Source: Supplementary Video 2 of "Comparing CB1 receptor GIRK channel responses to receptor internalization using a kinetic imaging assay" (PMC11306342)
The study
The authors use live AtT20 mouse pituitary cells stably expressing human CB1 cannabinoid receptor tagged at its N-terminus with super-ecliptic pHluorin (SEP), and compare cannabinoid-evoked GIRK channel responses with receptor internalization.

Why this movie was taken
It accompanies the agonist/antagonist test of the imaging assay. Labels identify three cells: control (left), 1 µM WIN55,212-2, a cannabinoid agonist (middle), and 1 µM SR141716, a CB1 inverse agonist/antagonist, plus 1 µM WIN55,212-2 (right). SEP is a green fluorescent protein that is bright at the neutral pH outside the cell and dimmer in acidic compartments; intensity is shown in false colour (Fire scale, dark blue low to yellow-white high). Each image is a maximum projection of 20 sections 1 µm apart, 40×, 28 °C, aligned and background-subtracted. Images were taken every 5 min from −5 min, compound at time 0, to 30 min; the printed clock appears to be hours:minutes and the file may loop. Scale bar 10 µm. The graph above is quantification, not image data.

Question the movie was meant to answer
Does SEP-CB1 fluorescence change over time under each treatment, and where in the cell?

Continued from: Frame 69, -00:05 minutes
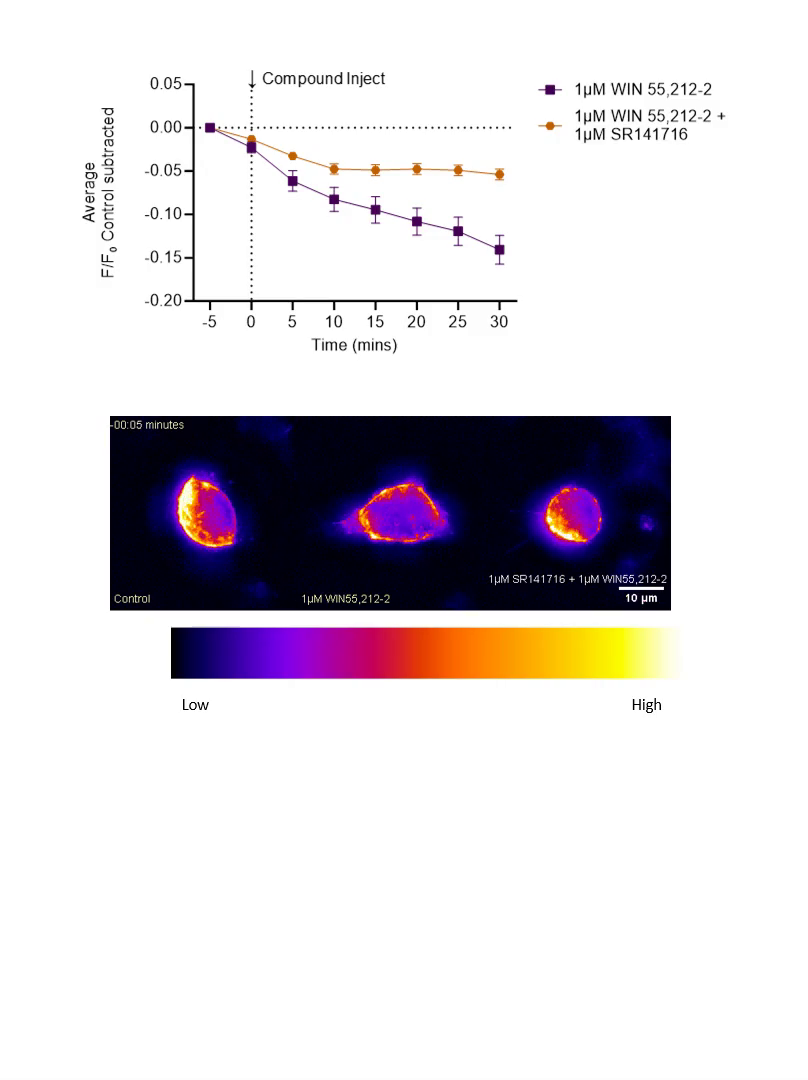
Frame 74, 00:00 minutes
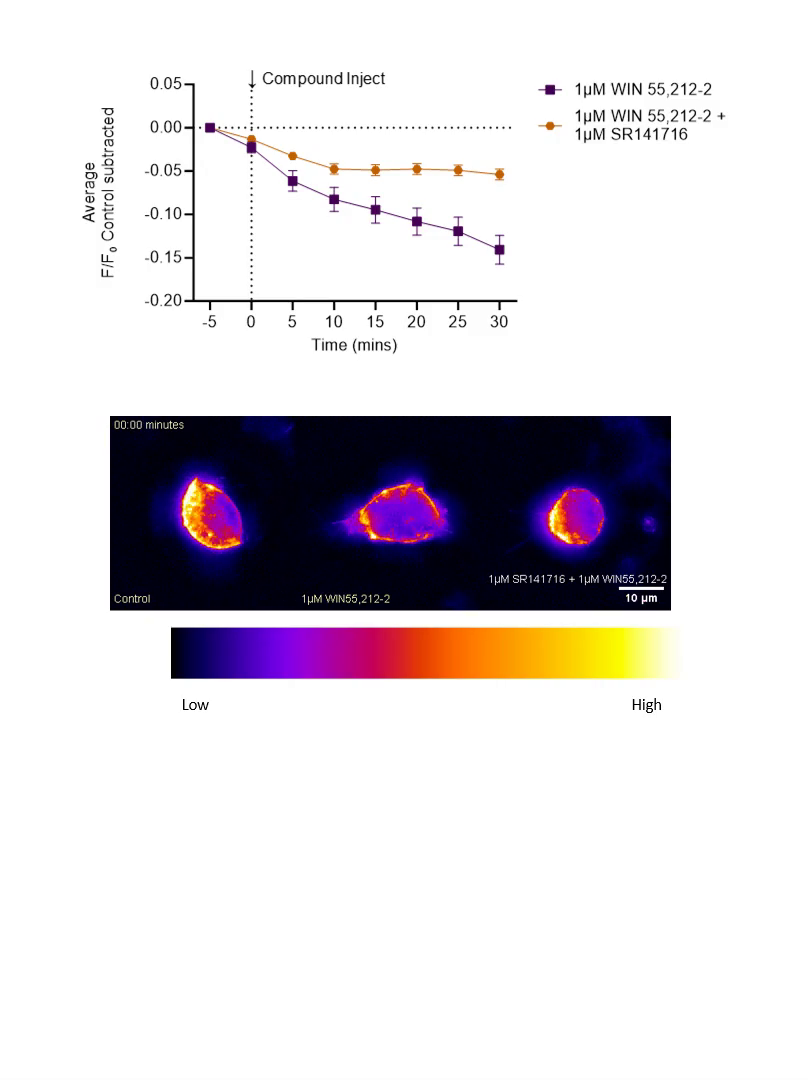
The cells are replaying the five minutes before the agonist could act, so this is not a new response. CB1 stays mainly at the plasma membrane in all three cells while that membrane is reshaped slightly.

The control cell's receptor-rich flank already becomes more mottled as its outline shifts by about 1 µm, and the brightest membrane spreads out, but the cell's total signal does not fall. This early change is therefore redistribution through movement, reshaping or focus, not bleaching or receptor loss; the control's small net dimming must come later.

In the WIN55,212-2 cell, the lower rim fades a little while membrane beside the taper and at the lower corner stays bright or sharpens. This supports the bright spots there being pre-existing folds or receptor-rich membrane, not agonist-induced pits. The SR141716 cell again loses signal along its lower edge but keeps a bright flank, which fits membrane reshaping better than selective receptor uptake.

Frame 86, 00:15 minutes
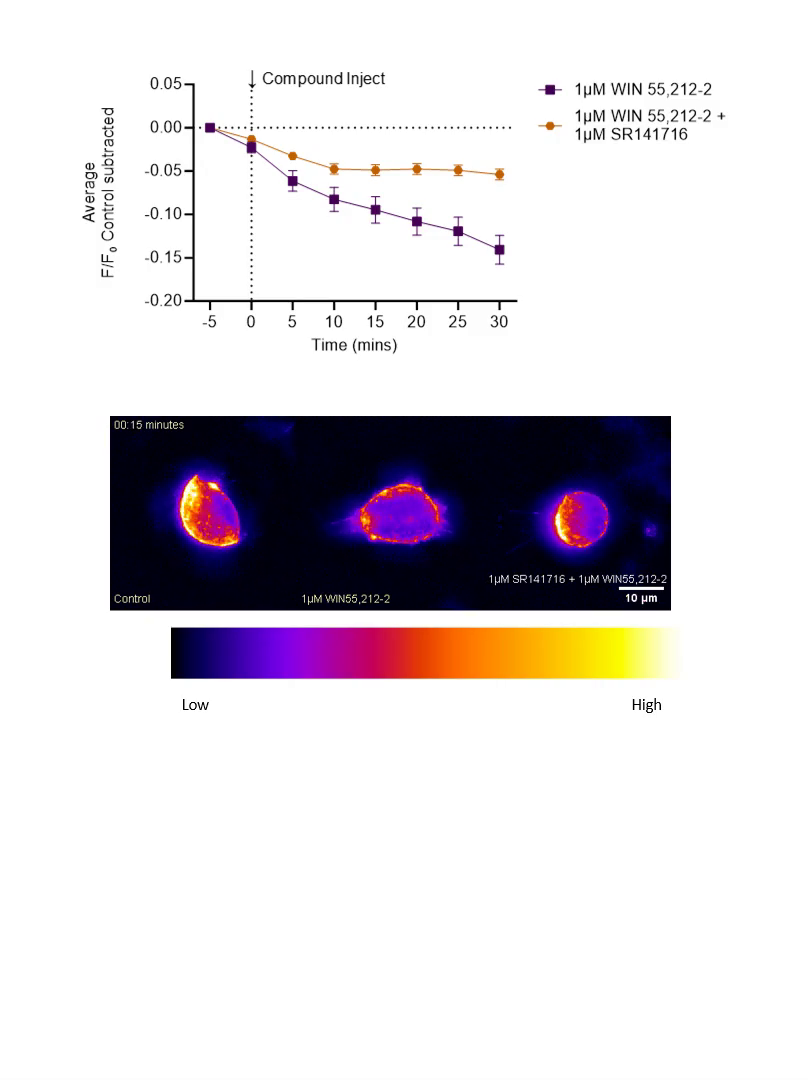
The WIN55,212-2 cell is again losing surface CB1 during the replayed first 15 minutes of exposure, probably because agonist-driven endocytosis outpaces receptor return. Its rim dims gradually, and even the bright membrane at the lower corner weakens without moving. That site is therefore probably pre-existing receptor-rich membrane that also loses some receptor, although flattening of a fold would look similar. The centre does not brighten in return, as expected if SEP-CB1 enters acidifying compartments.

The control cell's flank stays about as bright over the same period, so general bleaching is a poor explanation for the WIN cell's loss, with the caution that each condition is one cell.

In the SR141716 cell, the receptor-rich region extends along the lower edge by 10 minutes, then lies mainly along the flank again by 15. Such back-and-forth suggests cell movement or reshaping. It does not account for everything, however: the cell's total signal falls about 9%, slightly more than the WIN cell's 7%, so either some receptor is taken up despite SR141716 or the moving flank projects less brightly.

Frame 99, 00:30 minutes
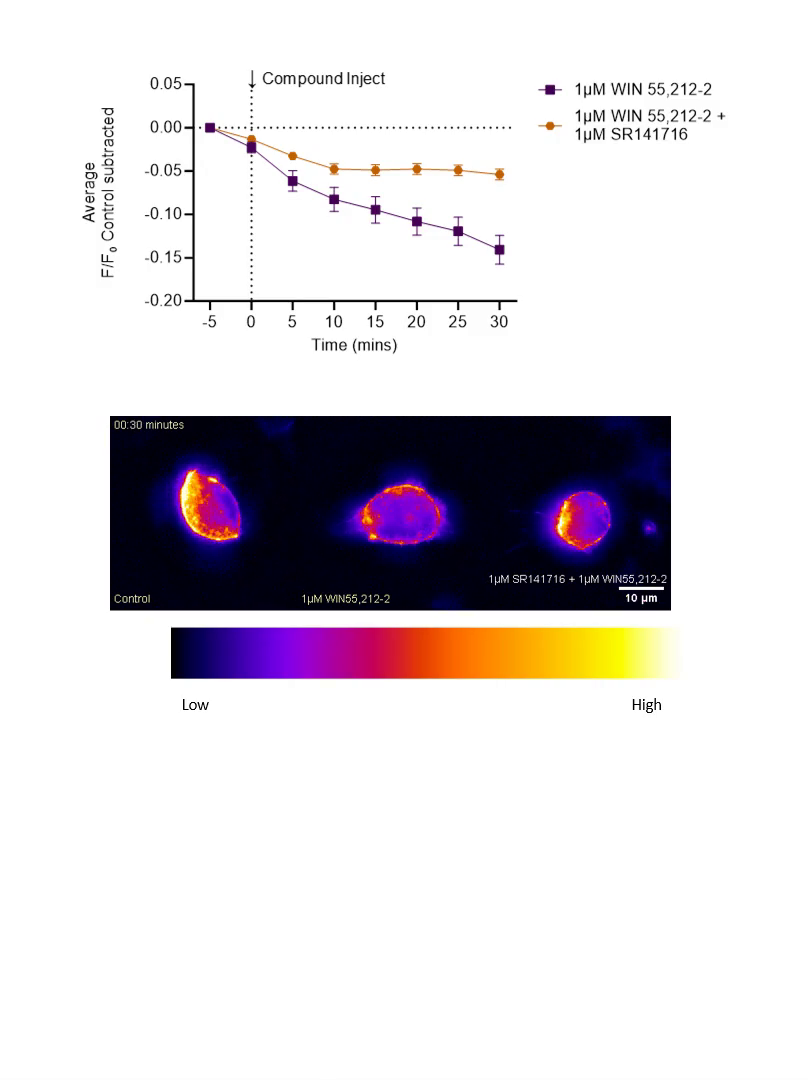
The agonist-treated cells continue to lose surface CB1 slowly, so endocytosis probably still exceeds receptor return, but most receptor stays at the membrane. The WIN55,212-2 average drops by only about 4–5% of baseline fluorescence between 15 and 30 minutes, to roughly 14% below control. The pictured cell's total falls about 3% over the same time, so its nearly complete rim is compatible with the average.

Faint patches across this cell's middle are stronger at 25 minutes and still present at 30, so they are probably more than momentary flicker. The central one was already visible at 15 and 20 minutes; the signal near the taper base is the newer part. They could be clustered endosomes that are only mildly acidic, or receptor on membrane over the nucleus. The receptor-rich sites beside the taper stay in place.

In the SR141716 cell, the brightest membrane shifts toward the lower edge by 20 minutes, becomes patchy there at 25 as the outline deforms, and returns to the flank by 30. Its total changes little from 15 minutes, apart from a dip at 25. Reshaping explains this better than steady uptake, while the flat combination average supports continued CB1 blockade.

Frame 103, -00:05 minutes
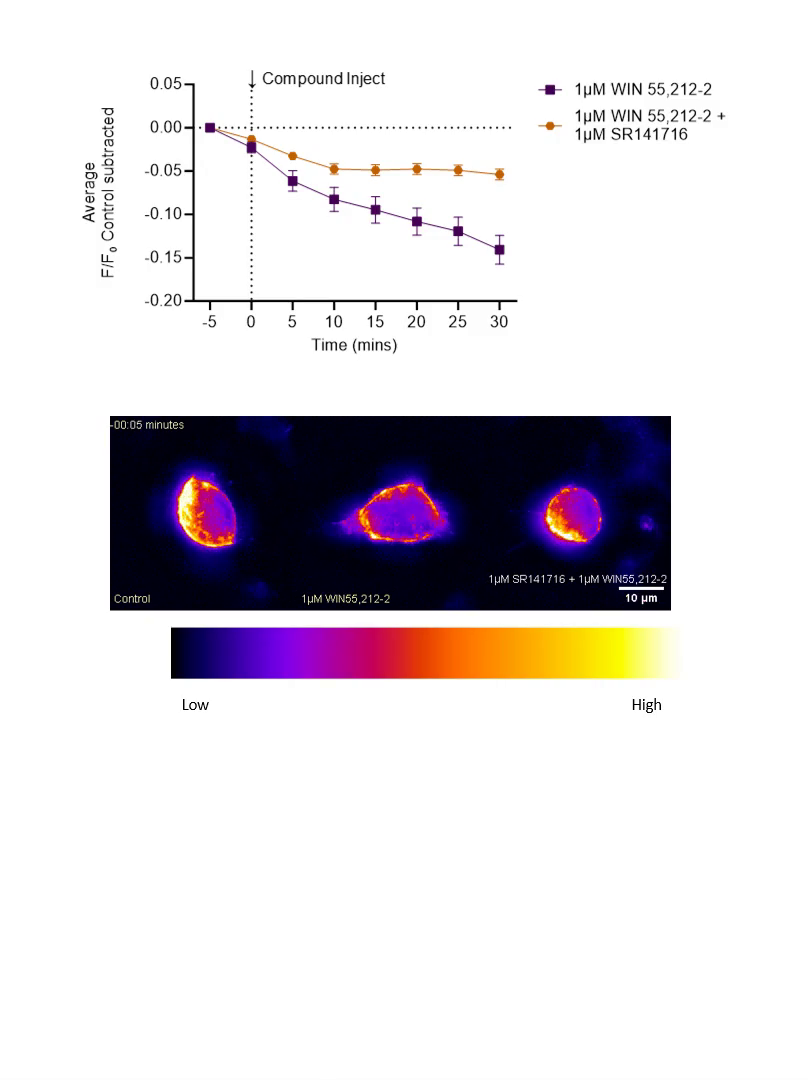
The cells are back at their untreated baseline because the movie has looped a third time, so the fuller rims do not show CB1 returning to the surface.

Set against 30 minutes, the WIN55,212-2 cell's receptor redistributes as well as dims. At baseline its long taper carries a weak SEP-CB1 signal and the adjoining membrane is a fairly continuous bright band, already brightest at the lower corner. By 30 minutes the taper is shorter and about half as bright, and compact clumps sit at its base and the lower corner. The retracting taper may fold or gather membrane there, but the corner is dimmer at 30 minutes than here, so gathering has not outweighed loss. Retraction would alter local brightness without endocytosis, so the loss along the rest of the rim is the better sign of receptor uptake.

The centre is already faintly mottled before treatment, with a spot at the place of one of the late patches, which weakens the case that all of them are agonist-induced endosomes. The control and SR141716 cells add nothing new.

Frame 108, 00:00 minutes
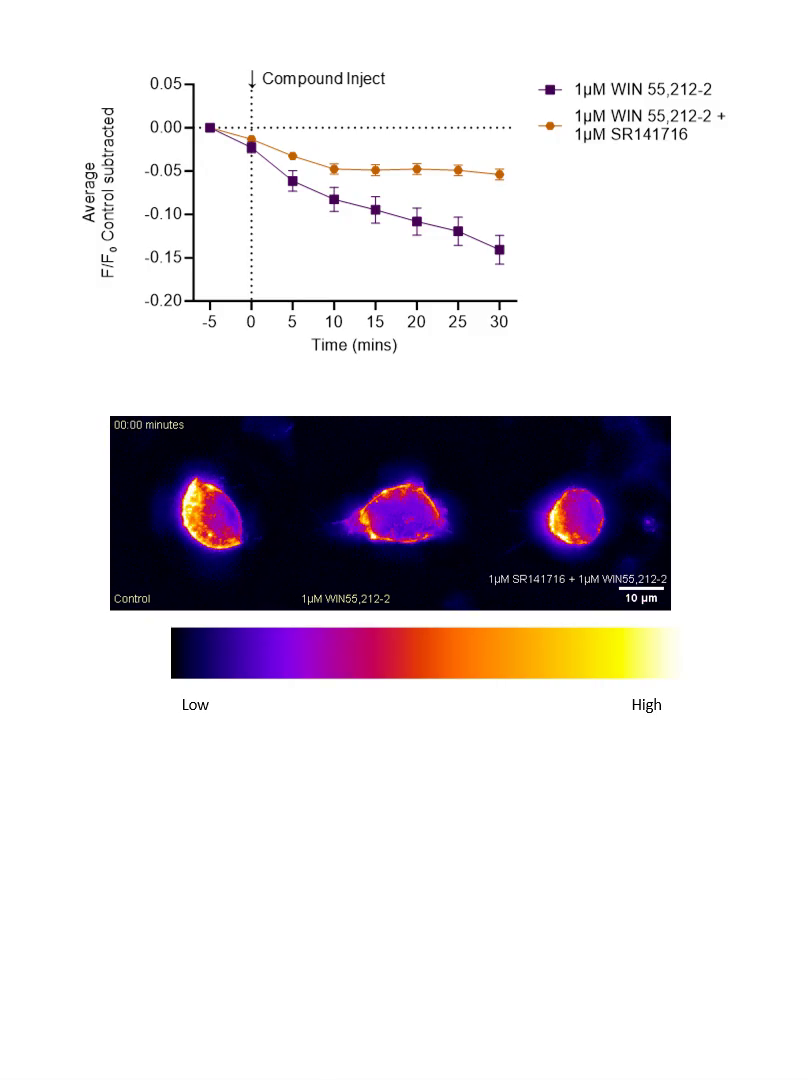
The cells are replaying the five minutes before WIN55,212-2 could act, so this is neither a new dose nor a new response. CB1 remains mainly at the plasma membrane in all three cells.

In the WIN cell, receptor-rich membrane at the lower corner is already drawing into a compact bright spot, while the neighbouring lower rim thins slightly and the long taper keeps about the same length. This weakens my last note's suggestion that taper retraction gathers membrane into these clumps, at least as the starting cause; local folding or ruffling before treatment is more likely, although later retraction could add to it.

The control cell's flank again becomes more mottled, and the SR141716 cell again loses signal along its lower edge while its flank stays bright. Such local changes without time for drug action show why a single cell's bright or dim patch is a poor measure of internalization.

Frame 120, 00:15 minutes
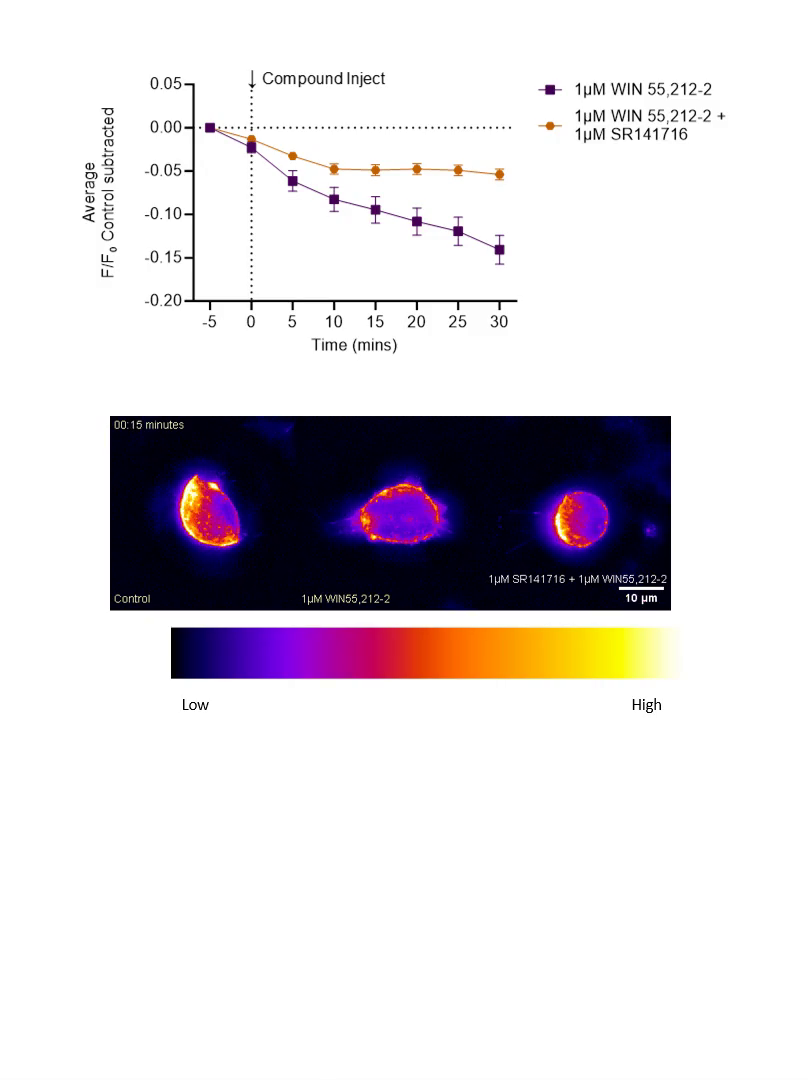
The cells are replaying the first 15 minutes of exposure. WIN55,212-2 is probably again driving gradual CB1 endocytosis: the agonist-treated cell's rim is still continuous at 5 minutes, then dims and looks more beaded by 15, with no matching rise in its centre. The compact bright spot at its lower corner dims but stays among its brightest sites, while patchy clumps persist at the base of the taper, so these receptor-rich sites do not simply grow with agonist.

The control makes the same point. A small, bright receptor patch beside its upper tip enlarges by 5–10 minutes and is compact at 15 without any drug, probably through membrane folding, so such clumps are not a signature of internalization.

The SR141716 cell's bright membrane extends along the lower edge and then returns to the flank. Two faint threads beside it stay fixed while the body moves away, and a brighter inner segment of one becomes visible from 5 minutes. They are probably thin processes or retraction fibres carrying some CB1; the inner segment may be newly drawn out or simply uncovered as the cell shifts.

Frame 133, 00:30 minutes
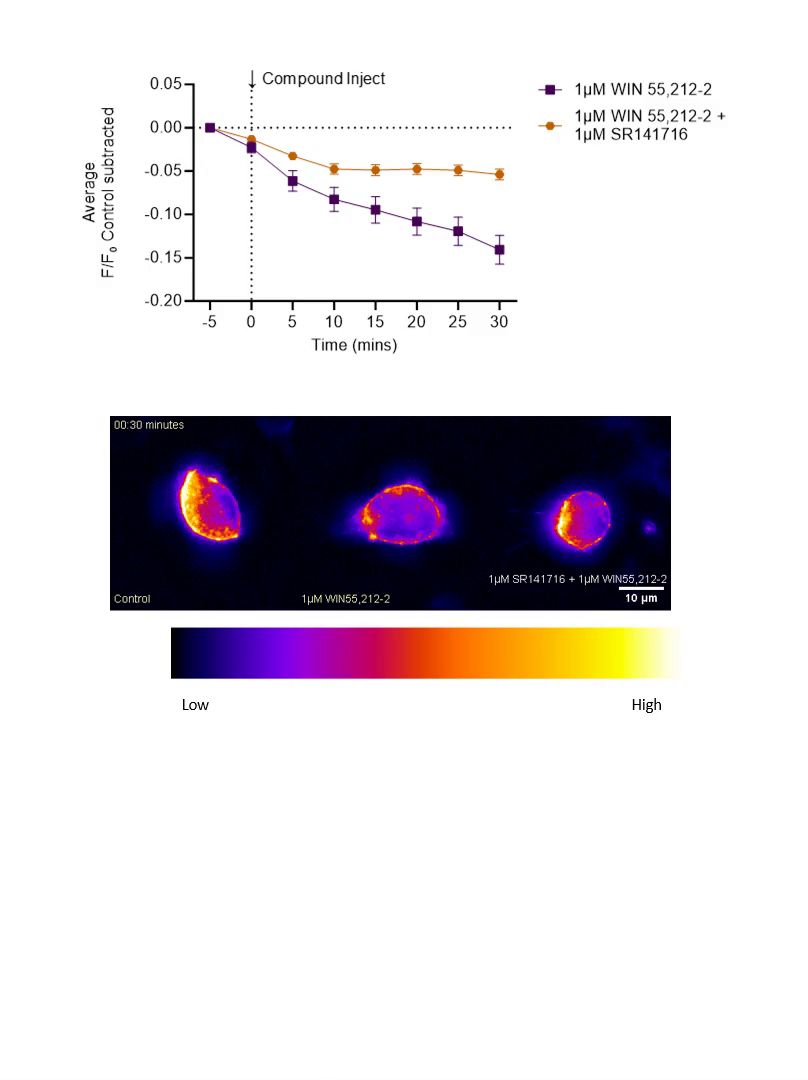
WIN55,212-2 is probably still driving slow net CB1 endocytosis in this replay. The pictured cell's rim thins further but stays mostly complete, with the side between the top and the taper losing most. The spot at its lower corner persists throughout: it brightens by about a tenth at 20 minutes and falls back to its 15-minute level by 30. A membrane fold or small ruffle at a fixed site fits this better than steady removal or steady growth, although recycled receptor delivered there could look similar. The taper draws in, and the thin process at its end disappears by 25 minutes.

Faint signal across the middle is again strongest at 25–30 minutes. That timing leaves mildly acidic endosomes possible, but projected membrane would look alike.

The threads beside the SR141716 cell last through the interval without moving, so they are probably stable thin processes or retraction fibres carrying some CB1. Its bright membrane becomes patchy at 25 minutes as the outline deforms. The control keeps its bright flank, while the patch near its tip shrinks to about half its 15-minute size, again without agonist.

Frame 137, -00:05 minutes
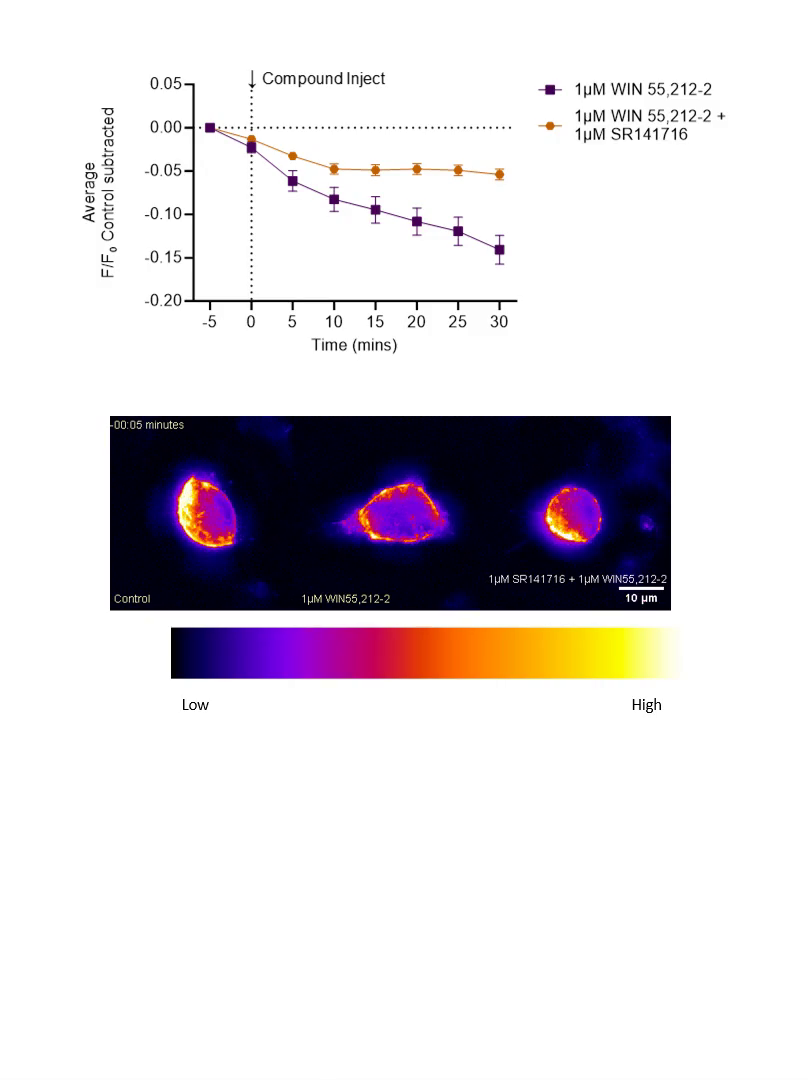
The cells are back in their untreated state because the movie has looped a fourth time, so the fuller rims do not show CB1 recycling or drug washout.

Across the real 35 minutes, the WIN55,212-2 cell rounds its angular upper membrane and draws in its long taper, yet it covers an area only about 5% smaller at the end. Overall shrinkage is therefore a poor explanation for the thinner, dimmer rim. Modest endocytosis into acidifying compartments still fits, although local membrane reshaping could contribute.

The control already carries a small receptor patch beside its upper tip at baseline, about as large as at 30 minutes. Its enlargement at 5–15 minutes was therefore temporary, showing that surface CB1 can gather and disperse locally without agonist.

The SR141716 cell starts rounder, with its bright membrane reaching further along the lower edge, and its body moves roughly 2 µm by 30 minutes. Both faint threads are already present beside it, in the same places as later, so they formed before treatment and are not a product of the movement seen here.

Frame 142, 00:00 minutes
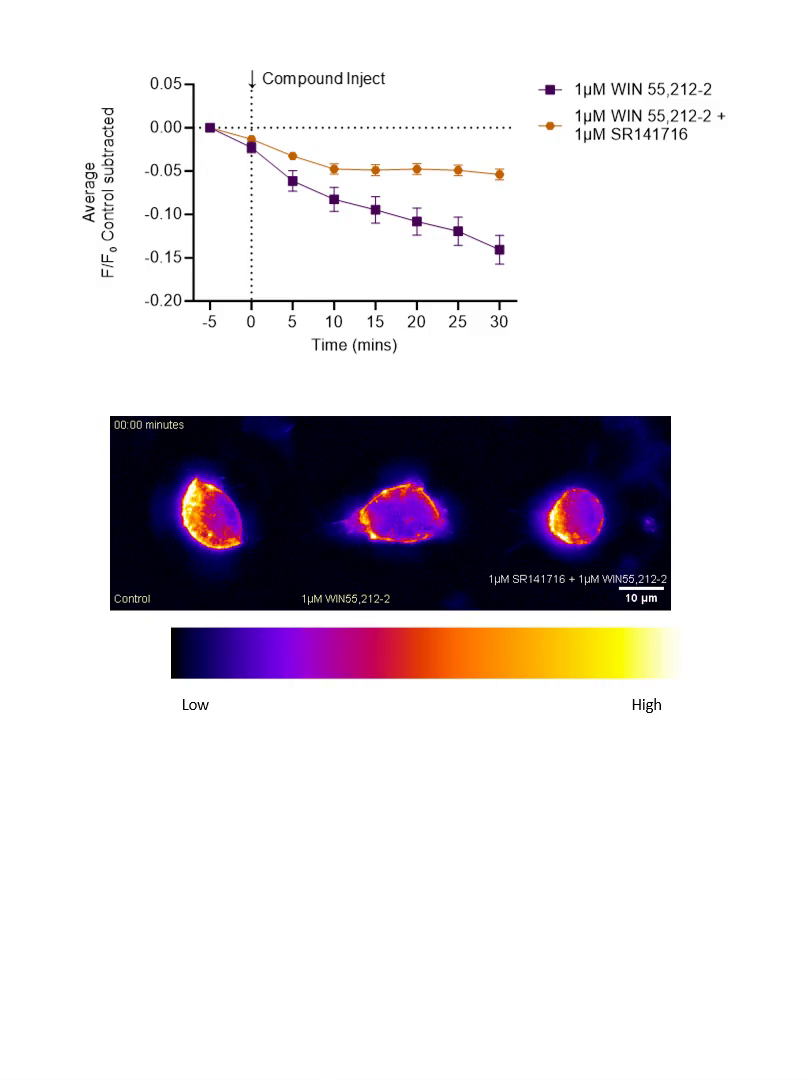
The cells are replaying the five minutes before WIN55,212-2 could act, so the changes reflect untreated membrane movement, not a new CB1 response. Receptor remains mainly at the plasma membrane in all three cells. The control cell body shifts by about 1 µm and the SR141716 cell by about 0.5 µm, while the WIN cell barely moves. About a quarter of the roughly 2 µm displacement I described for the SR141716 cell therefore precedes treatment, although imperfect alignment could contribute.

The faint threads beside the SR141716 cell are present at both times. That supports pre-existing thin processes carrying some CB1; if they are retraction fibres, they formed before this movie began.

In the WIN cell, the upper corner sharpens into a small peak as receptor-rich membrane at the lower corner becomes more compact. Its later rounding is thus not a steady one-way change, and local ruffling or folding before treatment remains the likelier cause of such bright spots than agonist-driven endocytosis.

